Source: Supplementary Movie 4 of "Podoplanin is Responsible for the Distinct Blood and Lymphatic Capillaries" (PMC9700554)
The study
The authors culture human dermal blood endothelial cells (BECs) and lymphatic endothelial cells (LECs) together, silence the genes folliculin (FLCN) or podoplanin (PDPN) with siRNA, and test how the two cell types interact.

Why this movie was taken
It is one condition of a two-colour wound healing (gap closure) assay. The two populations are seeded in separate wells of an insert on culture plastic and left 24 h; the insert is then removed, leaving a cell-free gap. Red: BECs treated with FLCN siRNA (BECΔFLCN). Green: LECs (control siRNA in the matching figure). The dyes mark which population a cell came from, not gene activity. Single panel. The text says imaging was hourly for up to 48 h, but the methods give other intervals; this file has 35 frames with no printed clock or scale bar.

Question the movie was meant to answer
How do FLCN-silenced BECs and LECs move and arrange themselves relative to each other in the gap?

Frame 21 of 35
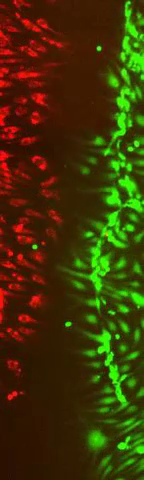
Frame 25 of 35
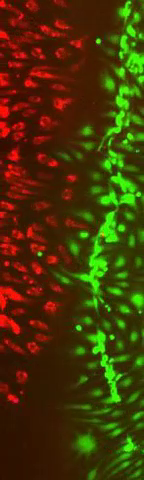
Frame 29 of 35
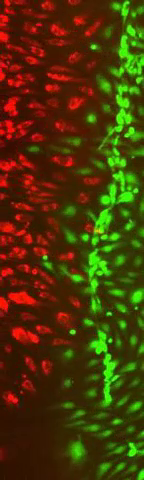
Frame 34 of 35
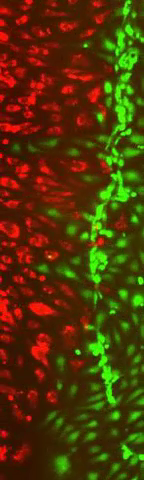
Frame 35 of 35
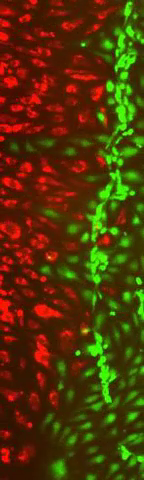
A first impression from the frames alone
An LEC reverses and compacts before a BEC body reaches it. Seen: one LEC moves out from the margin until about frames 25-26. It then drifts back towards its own margin in nearly every frame to the end, becoming brighter and more compact. When the drift begins, the nearest BEC body still appears to be about a cell length or more away. The LEC above shows a weaker late reversal. LECs lower down keep advancing among BECs over the same frames. The notes date the first retreat only to the end, as crowding; reversal near frame 26 makes body-to-body crowding a weaker explanation for its onset. Established: contact inhibition of locomotion can act through thin lamellae, and guidance cues such as semaphorin or ephrin can repel endothelial cells. Inference: an undyed BEC lamella may have touched it, a short-range repulsive cue may act, or tension from the LEC margin may have pulled it back. Repulsion would mean that some blood-lymphatic avoidance survives FLCN silencing beside cells that mix.

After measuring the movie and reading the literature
One leading lymphatic cell turns back in gap
One lymphatic cell at the front of a closing gap curves round and drifts back as blood-vessel cells approach, and the movie cannot show whether they repelled it, because it is one cell, the thin cell edges cannot be seen, and a similar turn occurs in the untreated control.

Control lymphatic cells (LECs, green) and FLCN-silenced blood endothelial cells (BECs, red) close a gap from opposite sides. The first reader picked out one LEC that turns back and compacts before a BEC body arrives, and raised surviving repulsion.

What cannot be tested comes first. There is one movie of this condition and one such cell; thin BEC and LEC edges are lost in the dim, compressed image. Cause is therefore open.

What is seen: the LEC moves from x 98 at frame 21 to x 86 at frames 25-26 and back to x 101 at frame 35; drift is too small to explain it. The nearest bright BEC body is about 23-32 px away when leftward motion stops, so the turn does precede body contact. It is 1 of 19 leader tracks here with at least 10 px out and 10 px back; 3 of 19 turn back by at least 4 px.

Two parts of the description need correcting. It is a gradual arc: at frames 25-27 the cell moves along the gap, sideways to the BEC front as a whole and somewhat toward its nearest body, an estimate that varies with threshold. And most shrinkage comes at frames 31-35, with contact; only loss of the forward lamella and the start of brightening come earlier.

Does it need a blood-lymphatic cue? Small turn-backs do not: 4 of 22 LEC:LEC leaders make them. The size of this one is less clear. None of 22 LEC:LEC leaders turns so far, whereas 1 of 5 in control BEC:LEC does. Those numbers are too small to decide, but they speak against dismissing repulsion outright. Simple pushing is also incomplete: in frames 32-35 a BEC process comes to lie on the LEC's right, yet the LEC keeps drifting right. That same end position, alongside a BEC, is odd for strong repulsion.

The likeliest account is ordinary leader-cell steering in a closing gap, into remaining open space or by generic contact inhibition (about 60%); this is inference. Surviving blood-lymphatic repulsion stays possible at about 10%.

The paper reports direction change on contact for control LEC-BEC and says that the mixing defect is reversed by silencing. Fig. 5d shows this cell without comment and there are no tracks; Fig. 4 and the supplement add nothing on it. Contact repulsion in confrontation assays is well known. What remains is one unexplained cell in a known class of behaviour.

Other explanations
1. Contact inhibition through unseen lamellae at frames 24-26, of any cell type (included above, about 25% as the onset cause). For: forward lamella lost as dim red approaches. Against: in the frame 26 row, dim red reaches about x 68-70 and the green foot about x 80, a 10 px gap. Unresolved.
2. Blood-lymphatic repulsion surviving FLCN silencing (about 12%). For: turn before body contact; comparable large turn in control BEC:LEC (1 of 5) and none in LEC:LEC (0 of 22). Against: sideways or toward the nearest body at onset; neighbours mix; it ends alongside a BEC process; one cell.
3. Crowding or pushing by BEC bodies (about 15%). For: most shrinkage coincides with contact. Against: onset precedes contact, and red lies on the wrong side in 33-35.
4. Tension from the LEC margin (about 10%). For: final motion is toward the margin and continues past a BEC process. Against: no tether resolved; fast motion along the margin first.
5. Drift or swapped identity (under 3%): checks give the same continuous track.

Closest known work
Nearest: PMC9700554 (source, opened): contact-triggered direction change for control LEC-BEC. What is left: one cell doing something similar against FLCN-silenced BECs, unproven in cause.
PMC10258918 (passages opened): fractal dimension of boundaries from the source's data; sharp for LEC-BEC, mixed for like pairs, intermediate for silenced LECs; no single-cell reversal in the passages read.
PMC6589087 (passages opened): confrontation assay, fibrosarcoma cells repelled by epithelial cells via EphB2; same type of reversal, other cells, with statistics.
PMC5550979 (passages opened): barrier removal and collisions, EphB2/ephrinB1 heterotypic repulsion strong, homotypic weaker; other cells.
Search results only, not opened: PMC9276766 (colliding monolayers displace each other), PMC7725783 (FLCN separates blood and lymphatic vessels), PMC5482063 (Semaphorin 4D contact repulsion in bone cells).

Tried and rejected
First automatic tracking flagged 9 of 96 advancing tracks here, 17 of 78 LEC:LEC, 9 of 34 BEC:BEC, 5 of 35 BEC:LEC, 19 of 37 file 5; inspection found merged or swapped identities and debris, so these are not used as rates. Strict linking replaced it, and does recover this cell (frame 25, x 86, y 130, 13 out, 13 back). Its limits: segmentation differs between movies, some debris stays in denominators, partial tracks are included.
Withdrawn: my claim that LEC:LEC leaders near y 190-235 retreat as far as this cell; identities there are uncertain when viewed frame by frame and strict tracks do not support it. Also withdrawn: that the first reader's refuting condition (equally frequent reversal with no BEC) is met; small turn-backs are similar in frequency (3 of 19, 4 of 22) but large ones are not shown.
A file 5 leader first read as reversing with no BEC in view in fact stalled, retreating only with red 7-8 px away.
Median green front retreats from 91 to 93 here, 88 to 95 LEC:LEC, 87 to 101 BEC:BEC, 58 to 99 file 5; it depends on masks and dilution of dye, so is weak evidence. Other movies are display-thresholded, so lamellae and brightness cannot be compared. Red background rises here, so faint red near the LEC was not called a lamella.

